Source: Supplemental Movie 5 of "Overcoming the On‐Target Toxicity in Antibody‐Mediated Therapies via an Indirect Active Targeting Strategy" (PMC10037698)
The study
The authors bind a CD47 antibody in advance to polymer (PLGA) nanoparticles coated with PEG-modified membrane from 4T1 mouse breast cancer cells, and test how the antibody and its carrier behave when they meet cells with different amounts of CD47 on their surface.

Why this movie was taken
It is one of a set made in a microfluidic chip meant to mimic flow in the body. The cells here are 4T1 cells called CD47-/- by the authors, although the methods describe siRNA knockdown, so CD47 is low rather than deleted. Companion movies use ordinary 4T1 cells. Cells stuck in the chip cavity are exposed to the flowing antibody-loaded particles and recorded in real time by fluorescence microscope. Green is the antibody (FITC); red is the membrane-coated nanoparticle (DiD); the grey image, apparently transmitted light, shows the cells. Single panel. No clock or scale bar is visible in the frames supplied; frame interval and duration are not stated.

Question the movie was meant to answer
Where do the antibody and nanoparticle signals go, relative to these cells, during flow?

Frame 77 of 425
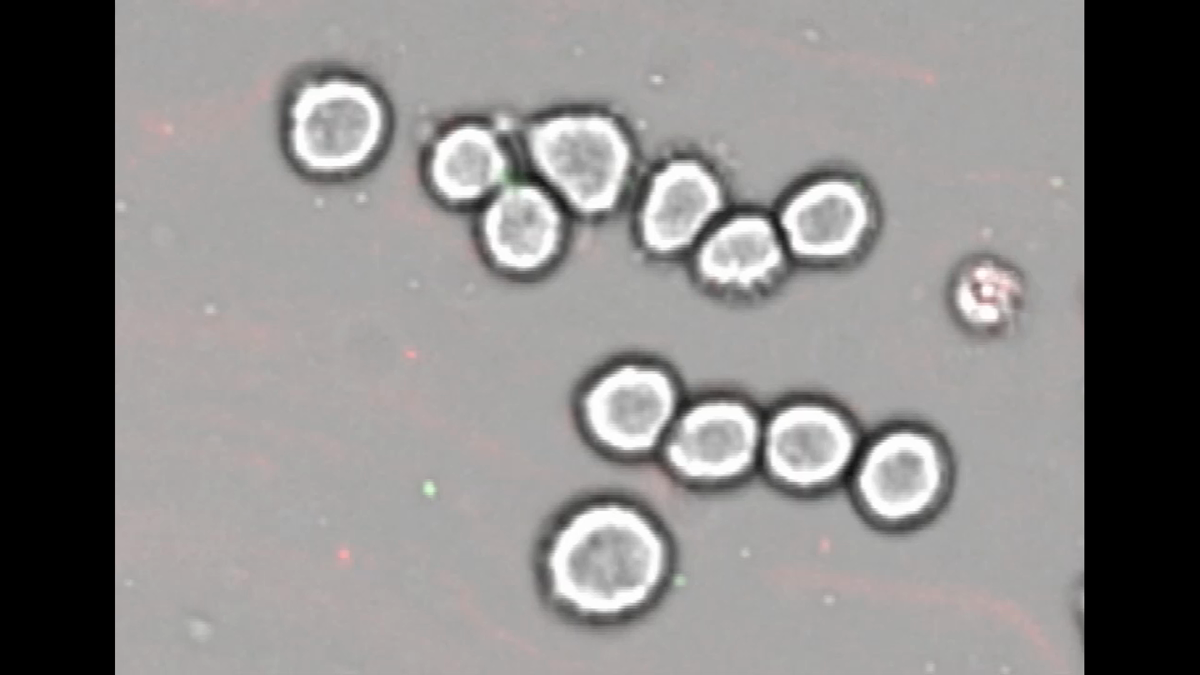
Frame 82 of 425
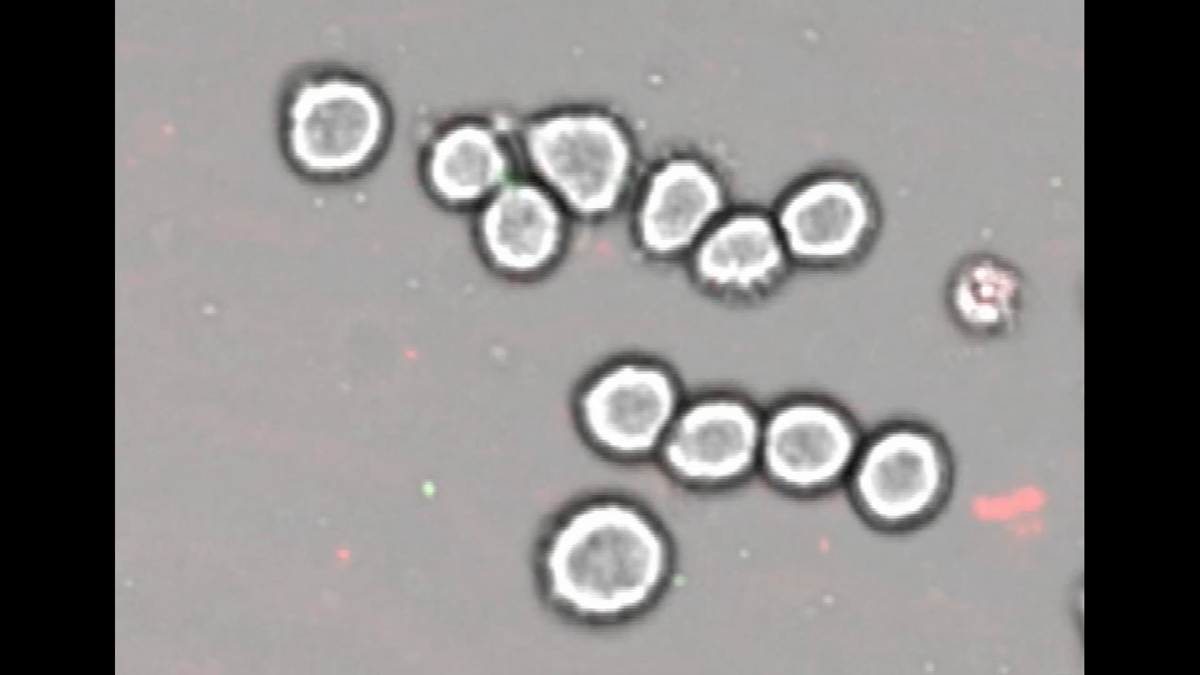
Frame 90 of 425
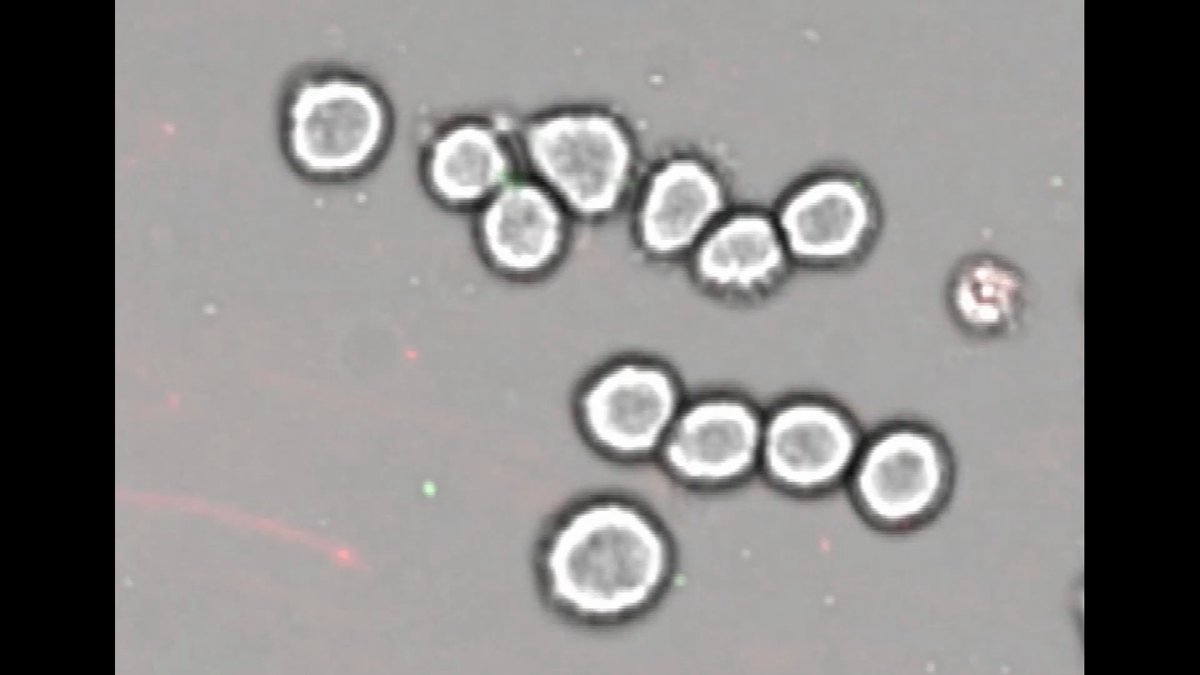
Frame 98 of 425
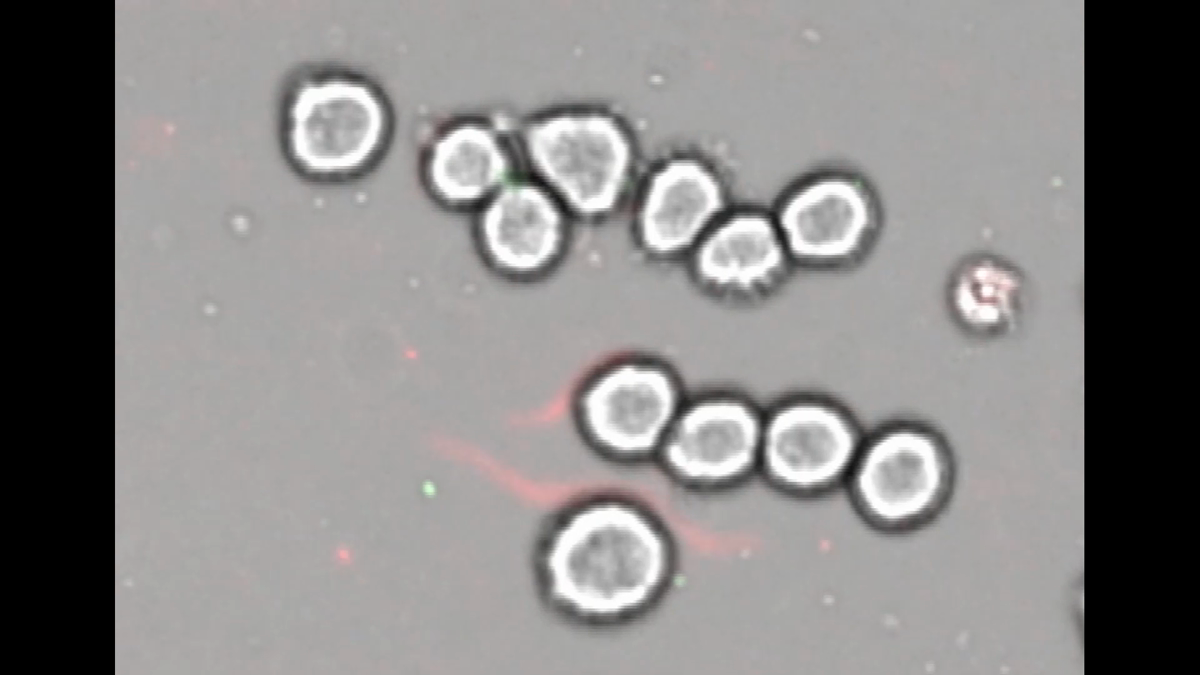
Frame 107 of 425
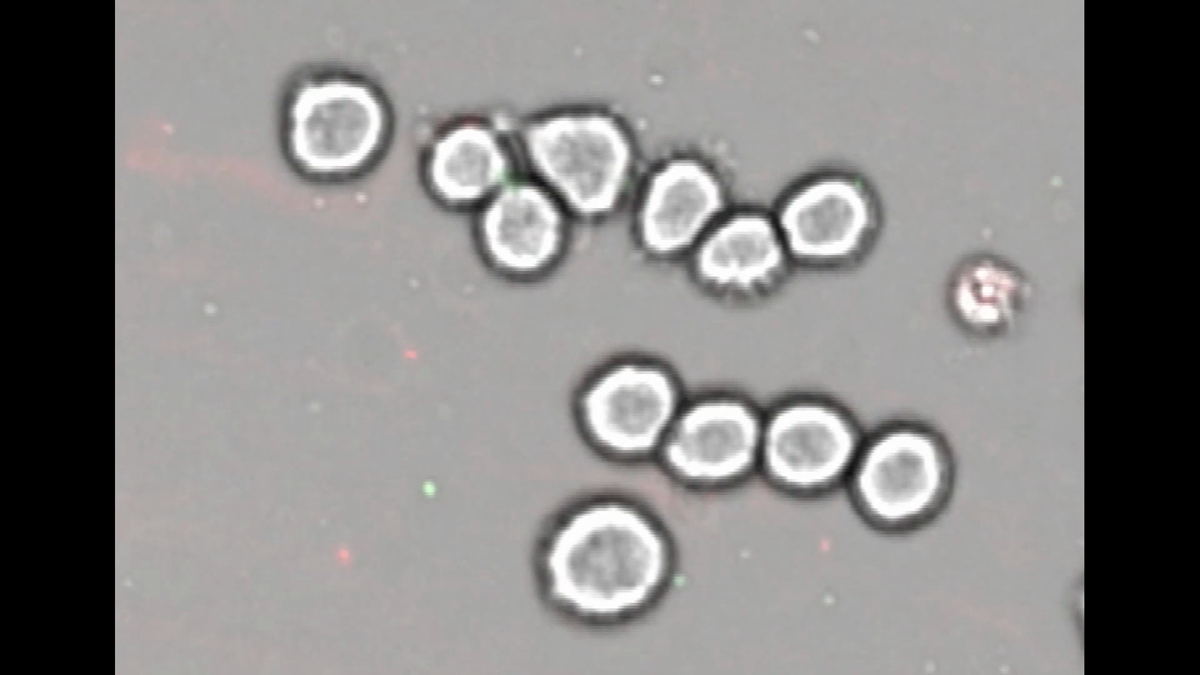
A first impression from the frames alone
Retained antibody and retained carrier occupy separate sites. Frames: persistent FITC foci (trio gap, end-cell speck, bright off-cell speck) show no evident DiD. Persistent DiD foci (chain notch haze, third-fourth junction fleck, granular body, chip spots) show no evident FITC. The trio gap and the chain clefts are both sheltered, yet each keeps only one label. Established: antibody binding is reversible and the antibody was pre-bound to the carrier. Inference: some antibody may separate from the carrier without abundant cell CD47, before or during flow, or free antibody or clumps may have been in the input. The lack of DiD-FITC overlap even on bare chip matters for reading separation in companion movies as a CD47-driven handover. A weak FITC signal per particle could also produce this pattern.

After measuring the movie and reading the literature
Antibody and carrier spots never visibly overlap
In one low-CD47 flow-chip movie, none of 17 stuck fluorescent peaks shows both antibody and carrier colour, but passing and newly landed carriers show no antibody colour either, so the movie cannot tell whether antibody left its carrier, was too dim to display, or arrived separately.

What would decide this finding is missing: raw channels, loaded particles in a cell-free chip, and an assay of free antibody. The cause therefore stays open.

In this chip, low-CD47 4T1 cells meet flowing carriers (DiD, red) with CD47 antibody (FITC, green) bound in advance. The reader noted that everything stuck is either green or red. As displayed, that holds: 0 of 17 fixed peaks, 10 red and 7 green, show both, and masks overlap by 0 pixels. It is one field of 44 distinct frames. The chain-notch haze is red only by eye in the maps.

That antibody separated from the carrier is not settled. Red in flow has no visible green either: 255 transient red detections, many of them repeats, against no green ones in 44 frames. Two of two red spots that land in view lack clear green, one strong and one weak. So the single-label state is already there on arrival. Either bound antibody is too dim, or the populations were separate beforehand.

Dim label is realistic: green injected at up to about 20% of the red was mostly lost after re-compression, though I tested JPEG and fixed spots, not streaks. Antibody clumps are realistic: Movie 3, antibody without carrier, shows green specks in flow and stuck off-cell. The Methods use palmitate-modified antibody and Sephadex G-25, which should let IgG through with the particles (established knowledge). Antibody aggregates posing as particles are documented (PMC7923005).

Several measurements go against this. No green clump arrives in Movie 5, though Movies 3 and 4 have them. Three of five green foci brighten during the movie, partly in steps that look like the codec, so slow green gain is not excluded. The authors' stock images and nano-flow show most particles carrying antibody, the latter after ultracentrifugation. Early loss is also possible, but the paper's 9,901 s dissociation time makes full loss within minutes unlikely (inference).

The paper shows this field in Fig 2G-c and reports no significant binding or uptake; it does not discuss the single-label spots.

The reader's caution about companion movies is fair. In Movie 4, 12 green mover detections carry no red, but red streak fragments have weak green. Cells are green from the first frame, and red more than doubles between two consecutive frames as colour rendering changes. That movie is weak evidence for watching a handover. I score this as an ordinary input and display effect, with modest value as a warning.

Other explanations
(a) Antibody leaves the carrier before the field (stock or tubing), without abundant cell CD47: about 20%. For: red in flow is already without visible green. Against: the paper's K off 1.01e-4 per s, 9,901 s, predicts about 6% lost per 10 min (inference); residence time is unstated.
(b) Antibody leaves at the chip or cell during the movie: about 5%. For: three of five green foci brighten. Against: no focus changes colour; 2 of 2 landings lack clear green at once.
(c) Sequential channel exposure: could separate colours of movers and so weakens the flow evidence too; cannot explain fixed foci; about 2%.
(d) Codec creates the foci: below 3%; they persist in place over 44 source frames. Hiding of weak co-label is part of the best explanation.
(e) Autofluorescence of the granular body or DiD leaving the membrane: about 5% as the main cause, plausible for single foci, untested.

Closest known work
Nearest opened: PMC7923005, fluorescent antibodies and protein labels form aggregates in plain buffer that can be taken for particles. Same: label-only particles without a carrier. Differs: flow cytometry of vesicles, no CD47 carrier, no flow chip.
PMC11936020 (opened): labels leave lipid particles in serum and cells; one label does not prove the particle is there. Same: loss of two-colour overlap, DiD used. Differs: lipid dyes on liposomes, not bound antibody.
PMC9417910 (abstract opening only): leftover unbound dye can lead to wrong conclusions on vesicles.
PMC8945370 (abstract opening only): counts functional antibodies per particle.
PMC10037698 (source, opened): claims CD47-dependent handover.
Left as new: only this instance, 0 of 17 fixed peaks two-coloured in a published control movie.

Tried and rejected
Zero overlap as mutual avoidance: rejected, about 0.04 chance coincidences expected. Absent green on DiD as proof of no antibody: rejected by the injection test. Foci that change from two-colour to one-colour: none found. Weak red in Movie 3 and early Movie 4 green movers as DiD: rejected, carrier-free Movie 3 has the same red/green ratio, 0.22-0.24. Rise of red in Movie 4 as uptake: unsafe. Total red jumps about 2.0 -> 4.95 between two consecutive source frames (near file frame 267), mover red/green ratio goes 0.24 -> 0.00 and total green drops 3.39 -> 2.62, which indicates changed rendering, acquisition or a cut; a time gap with real uptake is not excluded.

